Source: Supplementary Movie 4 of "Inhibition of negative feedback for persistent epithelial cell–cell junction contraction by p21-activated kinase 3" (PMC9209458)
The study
The authors film male Drosophila pupae while the genitalia rotate, about 24 to 36 h after puparium formation. Cells of the surrounding A8a epithelium (anterior compartment of segment A8) exchange neighbours by shortening some cell–cell junctions and growing new ones. The authors test what the kinase Pak3 does in this; Pak proteins are known as regulators of the cytoskeleton.

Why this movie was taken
It shows actin in living A8a cells in which Pak3 is depleted by RNAi driven by AbdB-Gal4; Supplementary Movie 3 is the matching control without the RNAi. Single panel, greyscale: the only signal is Lifeact::GFP, which labels F-actin (brighter means more labelled actin). Live confocal imaging; frames are maximum projections at the level of the adherens junctions (1 µm z step). The printed clock runs from 00:00 to 58:00, read here as min:s, about 30 s between frames (worked out from the frame count, not stated). Scale bar 10 µm.

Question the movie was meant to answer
Where is actin in Pak3-depleted cells, and how do its amount and shape at cell–cell junctions change over time?

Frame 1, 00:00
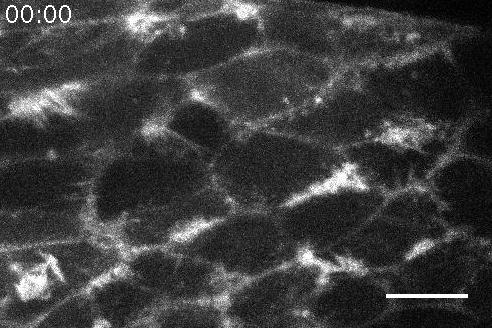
The A8a epithelium is a single sheet of cells held together at adherens junctions, where E-cadherin couples neighbours and, through catenins, connects to cortical F-actin. In normal pupae, A8a cells keep these junctions while remodelling them under myosin II and swapping neighbours, which moves the sheet as the genitalia rotate (PMC4682055). The actin must therefore be strong enough to carry tension, yet be rebuilt within minutes. Pak kinases generally act downstream of Rac and Cdc42 to tune actin and myosin, so depleting Pak3 asks whether this remodelling stays orderly.

At the start, the cells still form a continuous sheet, with F-actin outlining most borders, but they distribute that actin very unevenly. Some junctions carry only a thin, faint line, while others bear dense wedges, the central one about 10 µm long and broadest near a vertex. Several accumulations are ragged or fibrous, and fine actin spikes extend from one border into the neighbouring cell area, resembling filopodia or small bundles. This probably reflects excess or poorly confined assembly at particular junctions, though projection could merge medial apical actin with junctional actin. At its start, the control in Movie 3 shows short spikes on some cells but few dense patches: about 2% of the tissue area exceeds 2.5 times the median signal, against about 6% here. That fits an effect of Pak3 loss, with one pupa of each.

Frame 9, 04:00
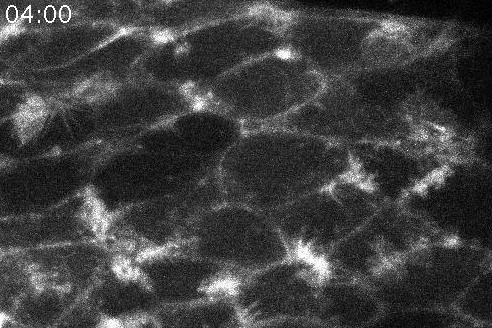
Pak3-depleted cells are assembling and dismantling their actin accumulations within minutes, so most of these are transient structures. At the central junction, the long dense wedge first broadens and turns ragged (by about 02:00), then loses most of its length, leaving a branched, spiky remnant near one end by 04:00. A border farther along that cell row gains actin from about 02:00, while the junction below it thickens until about 02:30 and then frays into a weak haze spreading into the cell area. The patch at the nearby lower vertex stays bright but bristles with short spikes.

Because neighbouring junctions gain and lose actin out of step, bleaching or a focus shift across the whole field cannot explain the changes. Local bursts of polymerisation followed by severing probably do, though myosin-driven flow could also move filaments. The thin outlines mostly persist, so the sheet stays continuous while actin surges. Control A8a cells in Movie 3 also change their junctional actin over minutes, but over the same first minutes their borders keep a more even outline and form no comparable wedge, so these bursts look larger than normal pulsing.

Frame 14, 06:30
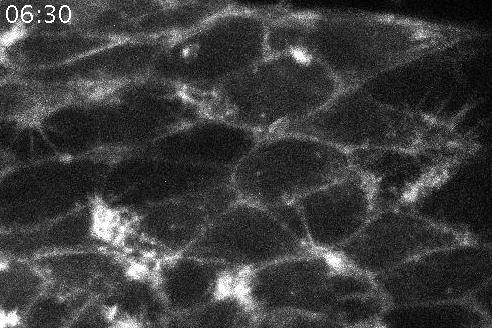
Actin bursts are dying down at some junctions and building at others, so Pak3-depleted cells can still clear an accumulation. The bristly patch at the lower vertex loses its spikes from about 05:30 and shrinks to a compact spot by 06:30, while the haze beside it vanishes and leaves thin borders. The branched remnant above fades, condenses into a knot on the adjoining border at about 05:00–06:00, then spreads along that border as a weaker band. Filament severing plus contraction or bundling probably accounts for this.

One spike rising from the lower patch at 04:30–05:00 precedes a thin, continuous line that outlines a rounded cell by 06:30. It may be a border regaining cortical actin or coming into the projection; without a junction marker I would not call it a new junction.

Meanwhile, the far-left wedge disperses to radiating spikes, whereas two patches farther along the lower rows become a broad, granular, connected mass. Clearance is therefore local, and some accumulations outlast several minutes.

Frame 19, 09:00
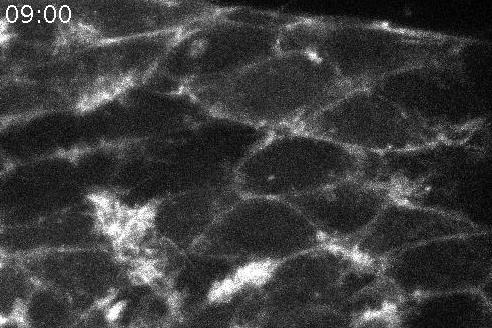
Actin in these Pak3-depleted cells is reorganising in both directions: loose networks condense onto junctions while other accumulations fall apart. In the upper-left row, haze gathers into a patch by about 07:30, then lengthens into a dense wedge along a border by 08:30–09:00. In the lower row, a blocky patch draws out from 07:30 into a compact bar following its junction. Bundling, or myosin pulling filaments to the border, could explain both, though new polymerisation may add material. The wedge toward the sheet's right edge instead shrinks and disperses to haze by 08:30.

The large granular mass does not clear. It opens into a mesh with a ring-like strand at 08:00, then thickens and spreads, suggesting that assembly there still keeps pace with disassembly.

The thin line I noted beside the rounded cell runs parallel to its neighbouring border at 07:00–07:30 and merges with it by 08:30, so a transient cable or cell edge now seems likelier than a lasting separate border.

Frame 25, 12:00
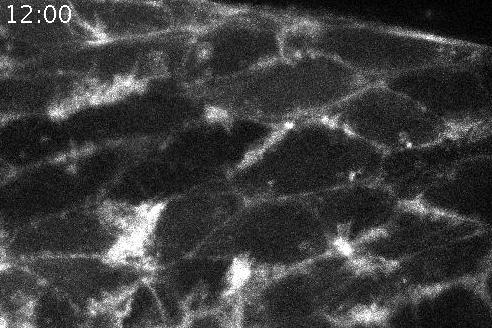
Pak3-depleted cells are now compacting their largest actin accumulation. The granular mass draws its mesh together from about 10:00 into a dense oblique bar by 11:00, leaving faint haze on one side and thinner strands below. Contraction or crosslinking of the network probably contributes, with disassembly at its margins.

The rounded central cell gains actin along one upper border from 09:30, and that border becomes a straight, dense bar by 12:00. Bundling along the junction would give this shape; whether tension rises there is not measured. The lower-row bar instead shortens to a block by 10:30–11:00, then narrows into an upright patch. Actin has retracted from part of that border; whether the junction itself shortened is unclear.

Organisation remains poor elsewhere. The upper-left wedge keeps a sharp lower edge but sprouts a spiky fringe into the cell above from 10:30, suggesting protrusive assembly mainly in one cell of the pair. The lower-right wedge collapses into a star-like focus near a vertex.

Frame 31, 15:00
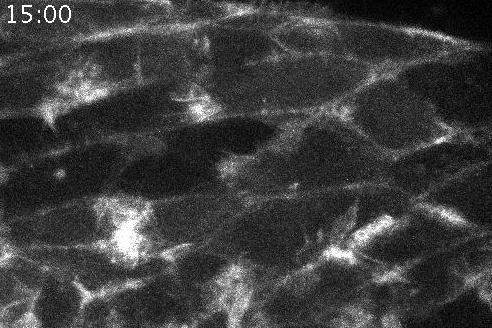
Pak3-depleted cells do not hold the bars they had just compacted: dense actin loosens back into spiky networks within about two minutes. The large oblique bar frays from 13:00, sends a thin spike past its upper end until about 14:30, and becomes a dense core under a broad haze by 15:00. A small lobe at its base draws out into a short strand. The upright lower patch likewise grows a slender spike from 12:30, then disperses. These spikes look like filopodia-like bundles, probably from unconfined polymerisation, though actin retracting from a border could leave similar fibres.

The rounded cell's bar loses actin from its upper end after 12:30, leaving a diffuse patch at the lower end, so it was a passing actin surge rather than a lasting cable along that junction.

Assembly meanwhile continues elsewhere: one arm of the star-like focus thickens into a straight, dense bar by 14:30–15:00, while fine spikes fan into the adjacent cell area. Condensation and fraying thus remain out of step between neighbouring junctions.

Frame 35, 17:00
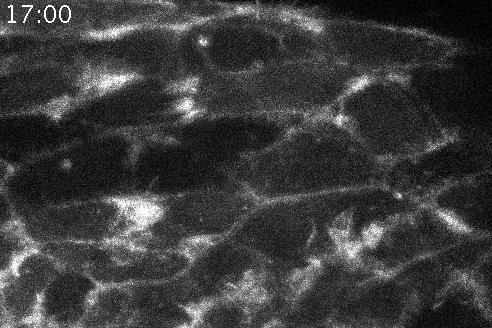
Pak3-depleted cells are redistributing the largest actin accumulation along the short border between two lower-row cells. Its dense core sits near the lower border until 15:30, spreads into a column across the row by 16:00, then concentrates into a wedge against the upper border by 17:00, leaving thin strands below. Actin flow could carry filaments that way, but disassembly at one end with assembly at the other fits equally well; tracking single filaments would be needed to tell. A few short spikes extend past the upper border from 16:30.

The straight bar beside the fan of spikes turns jagged by 16:00 and breaks into separate clumps by 17:00, so it too was short-lived. Upper-left, the ragged fringe condenses back onto its border by 16:00–16:30, showing that cells can re-bundle loose actin at the same site.

The rounded central cell loses its diffuse patch and keeps thin borders, while its upper-right neighbour builds a dense patch along one border from 16:00. Surges therefore remain local and unsynchronised.

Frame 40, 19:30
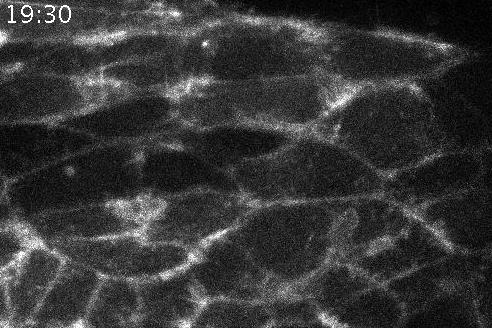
Actin in the Pak3-depleted cells is passing from dense clumps to thinner, more continuous borders over much of the lower sheet, so the cells can still rebuild an orderly cortex between surges. Along the lowest rows, hazy patches spread out by about 18:00–18:30, and thin, nearly straight outlines separate several cells by 19:00–19:30. The patch at the lower central vertex extends into a band following its border. Filament disassembly with re-bundling at the cortex probably explains this, though a slight depth shift could sharpen several outlines at once.

The large wedge does not settle this way: it narrows by 18:00, leaves a small bright focus at 18:30–19:00, then loosens into a granular mesh. The two clumps left by the jagged bar also decay, one opening into a loop-like lobe.

Surges nevertheless continue. At the cell up and right of the central one, actin flashes near a vertex at 18:00 and mostly fades by 18:30, while its upper border keeps a dense band that frays into the adjoining cell by 19:30.

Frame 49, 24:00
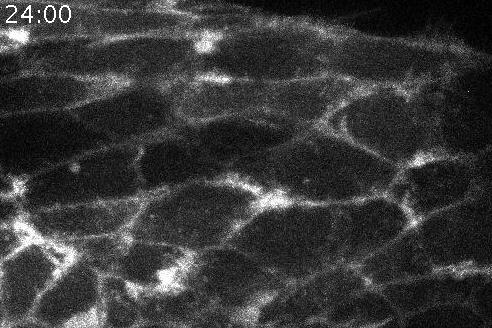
Pak3-depleted cells are entering a new round of actin surges after the quieter spell around 19:30–21:00: dense actin covers about 4% of the tissue area then and about 6% by 24:00. The band from the lower central vertex concentrates toward its lower end by 20:00–21:00, swells into a thick clump by 22:00, and by 24:00 has a dense core with a ragged arm. From about 22:00 the vertex at the other end of the same border also gains actin, while the stretch between them stays comparatively thin. A short arm projects from this vertex by 22:30–23:00, then lies along the adjoining border as a dense band by 24:00. Renewed assembly at both ends probably explains this, though flow from the middle could contribute.

The granular mesh nearby clears to a thin border by about 22:30, so disassembly still works. Elsewhere, foci at both ends of a short upper-row border are briefly bridged by actin at 22:30–23:00, and the lower-left mass opens into parallel strands by 24:00.

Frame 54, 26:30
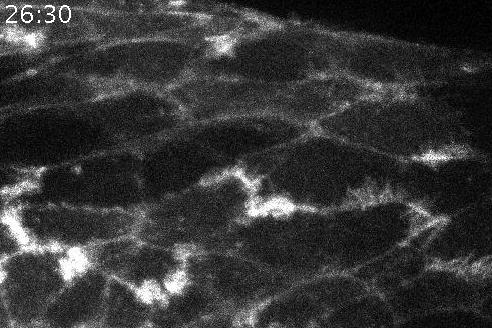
Pak3-depleted cells are now assembling actin in two forms at once: compact clumps at vertices and spiky fringes along borders. At lower left, the parallel strands close together by 25:00 and round up into a dense vertex clump by 26:00, while the stretch of border beside them sharpens into a straight, dense bar that stays joined to the clump. Network contraction or crosslinking would do this, with continued assembly possible. The neighbouring lower mass instead spreads along its border and resolves into two clumps by 26:30.

Along the surging central border, the previously thin stretch sprouts a comb of short spikes from 25:00, almost entirely into the upper cell. This one-sidedness fits protrusive polymerisation in that cell better than junctional thickening, though actin peeling off the border could look similar. The arc at the other end becomes stepped and jagged, while actin at the right-hand vertex draws out into forked strands.

The short border rising from that vertex loses its outline by about 26:00; without a junction marker, lost actin cannot be distinguished from a lost contact. The upper-row focus also fades, so clearance continues.

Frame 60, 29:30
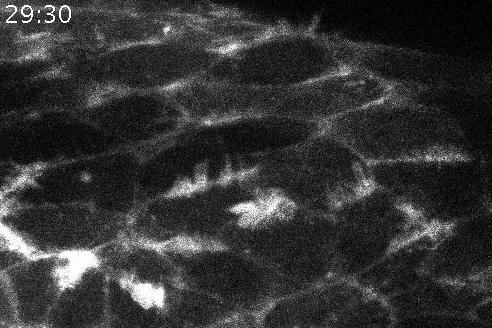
Pak3-depleted cells are now breaking one actin-rich border into separate, spiky domains. Along the central border, the jagged arc pulls straight by 27:00–27:30 as actin clears from the step joining it to the dense clump. One spike rises from this band at 28:30, and several stand upright by 29:30, all pointing into the cell above. Discrete bundles growing from a straight base fit filopodia-like polymerisation better than the peeling I considered earlier. The clump itself loosens into a frayed mass, while the comb farther along narrows to a tuft by 28:00 and then scatters. The thin actin between them fades, though cell contact may persist.

Elsewhere the cells still form compact structures. Of the paired lower clumps, one disperses by 29:00 while the other stays as a dense bar. The bright lower-left vertex clump persists, and a nearby vertex focus draws out along its border from 27:30. In an upper-right cell, granular actin resolves into thin outlines by 29:00, so ordered cortex and unruly bundling coexist.

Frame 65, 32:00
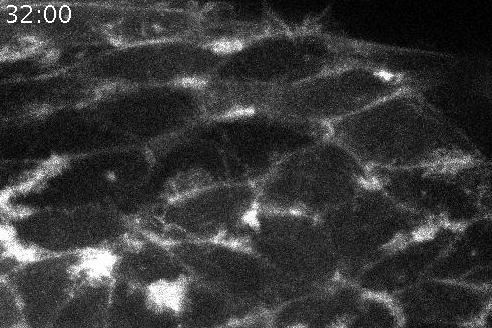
Pak3-depleted cells are dismantling the spiky fringe on the central border and recovering a thin, continuous cortex there, so the breakup I described at 29:30 was temporary. Of the upright spikes, one tall bundle dominates by 30:00–30:30, broadens at its base by 31:00, then thins to a faint strand as the dense band becomes haze above a fine outline. Loss of polymerisation at the tips with debundling probably explains this. The frayed clump meanwhile contracts to a small focus near a vertex by 31:30, leaving actin along thin adjoining borders. Their reappearance supports persistent contact, though without a junction marker this is not proof.

Spikes now also stand out from the outer margin of the visible sheet, several of them about 3 µm long by 30:30, reaching beyond the tissue outline. Out there no cell border lies beneath them, so they are more likely true protrusions than actin peeling from a junction.

The largest accumulations change shape without clearing. The lower-left vertex clump rounds up by 31:00 and then frays, while its neighbour's elongated bar shortens into a block by 32:00, probably through network contraction. Between them and the central cells, a broad band splits into fine strands. Disassembly thus remains local.

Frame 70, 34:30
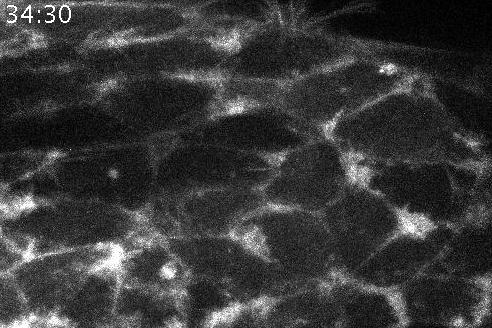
Pak3-depleted cells are now clearing their largest actin accumulations. The lower-left vertex clump stays dense until about 33:30, loosens, and by 34:30 has shrunk to a smaller focus where several thin, well-defined borders meet. Its block-like neighbour breaks up from 32:30 into a granular mesh, then leaves a compact round focus by 34:00. Severing with contraction of the remaining network probably explains both, and the focus may now be medial rather than junctional. The far-left band also thins to a fine line, leaving haze at its upper end.

Assembly meanwhile moves toward other vertices. On the right, a band spread along one border draws into a dense vertex clump between 33:00 and 34:30, while a second vertex patch swells nearby. In the centre, the last spikes disappear by about 33:30 and the small vertex focus fades, but a wedge builds on an adjoining border. Flow could contribute, though local turnover fits as well.

At the sheet's outer margin the spikes outlast those of the central border and lengthen into slender bundles, one about 7 µm long by 34:30, as growth at filopodial tips would give.

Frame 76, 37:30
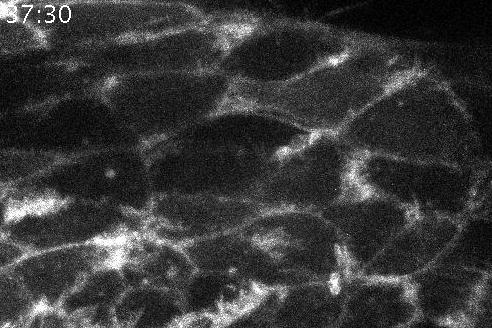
Pak3-depleted cells lose actin from one vertex while neighbouring sites gain it. The dense right-hand vertex clump turns upright by 35:30, becomes star-shaped by 36:00 and shrinks to a small remnant by 37:30. Over the same minutes, the second vertex patch lengthens into a ragged band along its short border, and the central lower vertex builds a column up an adjoining border from 36:00, with a compact rod beside it. Local turnover at each site is the simplest reading; nothing in the frames shows filaments passing between them, and the coincidence in time may be chance.

The central wedge loosens into a diffuse patch inside the cell, while a thin arc outlines the border above it, so some of this actin is probably medial rather than junctional.

Clearance at lower left was temporary: that vertex re-expands into a spiky network by 36:00–36:30, though the round focus beside it disperses. A lower border meanwhile grows a comb of spikes into the cell above, repeating the one-sided fringe seen at 26:30.

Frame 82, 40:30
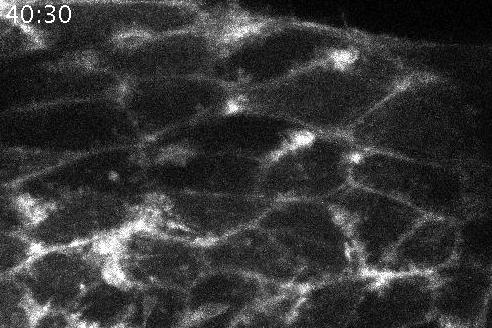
Pak3-depleted cells are clearing actin from one short border while their largest accumulation spreads from the lower-left vertex. There the spiky network becomes a dense band along the row's border from 38:00, with a fringe of spikes into the cell above by 38:30–39:00, and a column that grows down an adjoining border until 39:30, then loosens. Assembly on several borders meeting at one vertex probably explains this, though flow out of the vertex is possible.

On the right, the ragged band narrows from its sides, is pinched into two foci by 39:30, and by 40:30 leaves a thin, continuous outline with one small focus at the upper vertex. The cortex thus outlasts the surge, probably through disassembly plus contraction of what remains. The column from the central lower vertex climbs most of its border by 39:00, then frays into strands by 40:00–40:30, as the rod beside it shrinks away and the border to its right thickens. The diffuse patch inside the cell fades to faint strands, as expected of a transient medial network.

The lower comb becomes a broad haze and then thin borders. The rounded cell's jagged upper-left border condenses into a straight bar by 38:30, and two upper-row foci grow from about 39:30, so surges remain unsynchronised.

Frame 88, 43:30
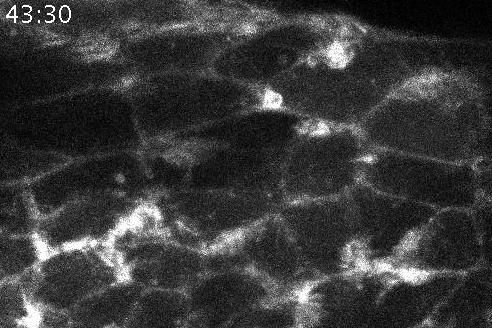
Pak3-depleted cells are clearing actin from the border above the central lower vertex while building it on neighbouring borders. The frayed column there briefly fills in as a ragged band at 41:00–41:30, then empties from the top down, leaving a rounded, fibrous patch at its base by 43:30. The upper stretch is now barely outlined, but without a junction marker this shows lost actin, not lost contact. The border to the right builds a wedge from 42:00, and another dense band lengthens to the left. Retraction toward the vertex could explain the column, though severing from the top fits too.

The rounded cell's oblique bar gathers at its upper end by 41:30, then spreads along the upper border and turns granular, leaving a thin line where it had been. At lower left, one lobe rounds up by 41:30 and shrinks to strands, while the haze above condenses into a hook-shaped band. An upper-right cell gains a broad, diffuse cap from 42:30, probably partly medial actin.

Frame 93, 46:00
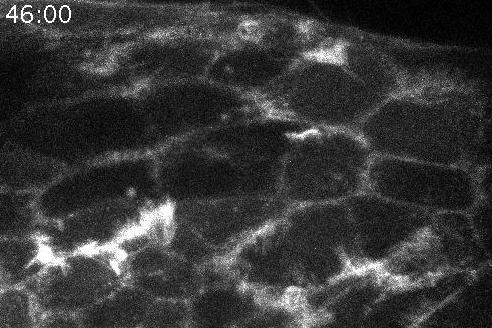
Pak3-depleted cells are pulling some actin accumulations into narrow bundles while spiky, one-sided assembly continues beside them. At lower left, the hook-shaped band straightens into a jagged bar by 44:30, then opens at its free end into a loop and, by 46:00, a fan of fibres. Its descending branch meanwhile thins and shrinks to a short spur, leaving faint actin along its former path. Local disassembly there with fresh polymerisation at the bar's far end is likely, though flow into the bar is possible.

The wedge on the central oblique border narrows and extends along it by 45:00, while fine spikes comb the cell below, again mainly on one side. The patch on the rounded cell's upper border likewise sharpens into a short rod by 45:30, probably through bundling.

The nearby vertex focus disperses after 45:00, and the lower-right wedge becomes a diffuse, probably medial patch. The upper-right cap dims by about a third by 45:00 but leaves a fibrous haze. Where the right-hand column had emptied, a thin arc marks the border again by about 45:00–45:30, so contact there probably persisted. Surges therefore still end locally, at different times.

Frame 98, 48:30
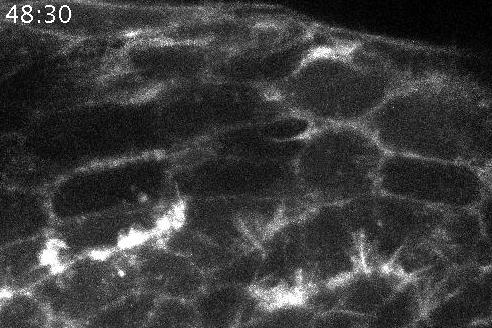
Pak3-depleted cells are bundling actin tightly at one border while, at three others, the actin opens into spikes. At lower left, the fan of fibres closes onto the bar by 47:00, which then separates into beads along a thin outline, with one fine spike at its free end by 48:30. The spur below loses its connection by about 47:30–48:00 and shrinks to a dot, fitting severing at its base followed by depolymerisation. The nearby vertex clump pulls in its radiating spikes and becomes lobed.

The central wedge instead loosens to haze by 47:30, from which crossed bundles emerge by 48:00. On the right, a bristly fan resolves into a few upright spikes, and the blocky patch beside it also sprouts. Bundling of loose filaments, probably with growth at their tips, would explain this sequence.

The rounded cell's rod disperses by 47:30; a thin strand then closes a small loop against the upper border, perhaps outlining its neighbour's narrow tip rather than a new contact.

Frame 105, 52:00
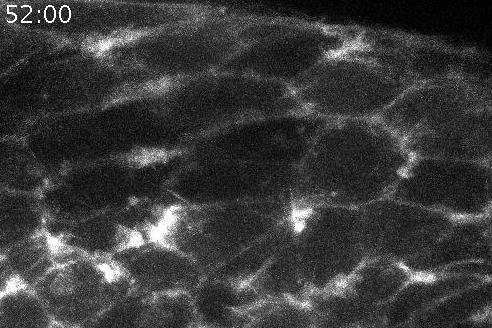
Pak3-depleted cells are collapsing a loose actin network into one vertex clump while clearing spikes nearby. The crossed bundles below the rounded cell become a fan by 49:00 and dense haze by 50:00, then draw together at its lower-left vertex by 51:00 and brighten into a compact clump by 52:00, leaving thin adjoining borders. Contraction or crosslinking probably gathers these filaments, with disassembly at the margins, though local assembly may add to the clump.

On the lower border, the upright spikes lengthen into slender bundles until about 50:00, then thin and mostly vanish by 51:30 as the blocky patch at their base flattens. Loss of tip growth followed by debundling would fit. The lower-left bar also shortens into a jagged clump, while a separate focus brightens below it.

The rounded cell gains foci along its right border. The strand closing the small loop fades by 52:00, so it was more likely a transient bundle than the neighbour's tip I suggested.

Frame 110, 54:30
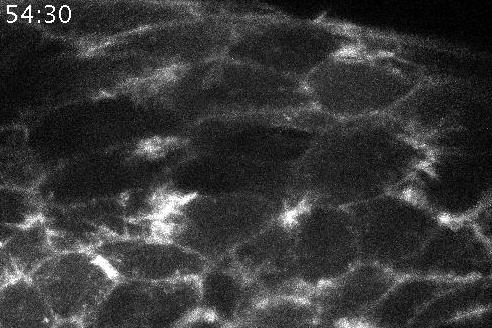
Pak3-depleted cells are unravelling one large actin accumulation into a spiky network while packing actin into a tight bar on a border just below it. At lower left, the smaller clump flattens and sends up a spike at 52:30. By about 53:00–53:30 a thin strand links it to a small focus on the border above. The large clump beside it stays dense until then, but by 54:30 it has frayed into lateral fibres, some reaching the strand. Bundled polymerisation from the clump probably builds the strand, though filaments pulled out of a contracting network could look similar, and I would not call it a new junction.

The focus below narrows into a straight, dense bar by 54:00, fitting bundling or crosslinking along that border. The compact vertex clump below the rounded cell loosens by 53:00, then re-forms as an oblique wedge, so that compaction was brief. The rounded cell's right border grows a spiky fringe from about 52:30, mostly into its right-hand neighbours but with one spike into the rounded cell itself at 53:30, so both sides of a border can protrude. Dense clumps build at the two vertices just below it by 54:30, while the lower-right patch disperses, leaving a thin, continuous outline.

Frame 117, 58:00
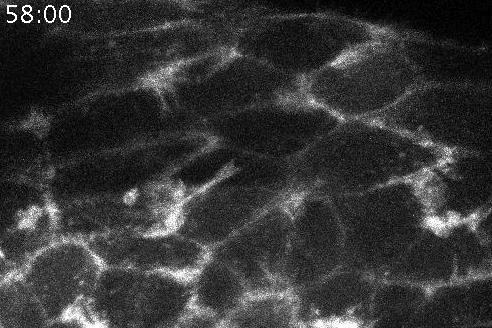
Pak3-depleted cells are loading actin onto the rounded cell's right side while the large lower-left clump reorganises into a dense edge with one long bundle. On the right, the spiky fringe pulls in to a smooth, dense hook along the border by 56:00, and the vertex below swells into a two-lobed clump that stays dense to the end. Fresh assembly with bundling would explain both.

The lower-left clump becomes a broad oblique mass over a compact base by 56:00. By 57:00 it concentrates along one side, leaving granular, probably medial haze behind. A straight spike sharpens from its upper arm and lengthens to about 7 µm across the cell area above by 58:00, as expected of bundled, filopodia-like polymerisation.

The strand to the small focus fades by about 55:30, so it was transient; the focus rounds up alone. The tight bar just below thins from 55:30 to an ordinary border by 58:00, and the wedge below the rounded cell loosens after 57:00, probably through severing and debundling. These local losses do not add up to a quieter sheet: dense actin rises from about 5% to 7% of the tissue area between 54:30 and 58:00. To the end, then, surges arise and clear locally, reaching sizes not seen in most of the control movie.

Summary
A8a cells form a continuous sheet whose adherens junctions couple to cortical F-actin. In normal pupae, junction remodelling under myosin II lets cells exchange neighbours (PMC4682055). Pak3-depleted cells keep thin actin outlines on most borders, but load a few borders and vertices with dense, changing actin. Wedges and spikes are present at 00:00. The central wedge frays by 04:00, and a granular mass compacts into a bar by 11:00, then loosens by 15:00. After partial clearing around 18:00–21:30, new surges build by 24:00. Spiky fringes grow from the central border at 25:00–29:30 and clear by about 33:30, while longer spikes extend beyond the sheet's outer margin (29:30–37:00). Large lower-left clumps form by 26:00, shrink by 34:30, and the vertex re-expands by 36:30 into a spiky bar that lasts past 48:00. Later surges move among several borders, and at 54:30–58:00 a long bundle sharpens and the rounded cell's right side loads with actin. Sites are out of step, so local assembly, bundling and disassembly probably drive the changes, with possible flow. Myosin, tension and completed neighbour exchanges are not shown.

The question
In Pak3-depleted cells, F-actin lies along most borders as a thin line and concentrates in dense patches at some junctions and vertices (00:00, 43:30). Some haze is probably medial, which projection cannot separate. Amount rises and falls locally: local signal keeps about half its correlation after 2 minutes and none after about 5, though some clumps last longer. Sheet-wide, dense actin (above 2.5 times the median) wanders between about 4% and 8.5% of the tissue area without steady rise or loss. Shape cycles between haze, wedges, straight bars, compact clumps and spikes (11:00–15:00, 29:30, 48:30, 58:00).

The control in Movie 3 differs: over its first 30 minutes dense actin covers about 2% of the area against 6% here, the largest patch averages about 6 µm² against 28 µm², and local signal fluctuates about half as much. Control cells keep more even outlines, with only short spikes. Pak3 therefore seems to be needed to keep junctional actin thin and evenly spread. This rests on one pupa of each, in possibly different regions, with part of the control leaving focus; more pupae and a second RNAi line would settle it. Effects on junction length need a junction marker.

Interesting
First, spikes often project mainly into one cell of a pair (26:30, 29:30, 37:30), and some reach beyond the sheet (30:30–37:00), where peeling from a cell border is unlikely. Cells may be building filopodia-like bundles. This is unexpected, because in Drosophila glia Pak3 loss reduces filopodial projections (PMC7499821). Inhibiting class I Pak kinases in mouse fibroblasts instead makes actin more excitable (PMC12273633), which would fit these surges. I am confident of the asymmetry, less of its cause. Mosaic Lifeact labelling with a membrane marker would identify the owner; reducing Ena or formins would test the mechanism.

Second, loose networks repeatedly condense into bars or clumps, then fray (09:00–15:00, 48:30–54:30). Cycles of contraction or crosslinking followed by severing could explain this. I am confident of the shape changes, only moderately of the mechanism. Imaging myosin II alongside actin, inhibiting Rok and photobleaching actin would test it.

Third, one site sometimes empties as nearby sites fill (34:30–40:30), which might suggest competition for actin. Across the movie, however, sites 5–13 µm apart vary independently (mean correlation near zero, no lower than for distant sites), so these cases are probably coincidence. Surges seem to be triggered locally; activating Rac at one junction with light and asking whether its neighbours lose actin would test that directly.

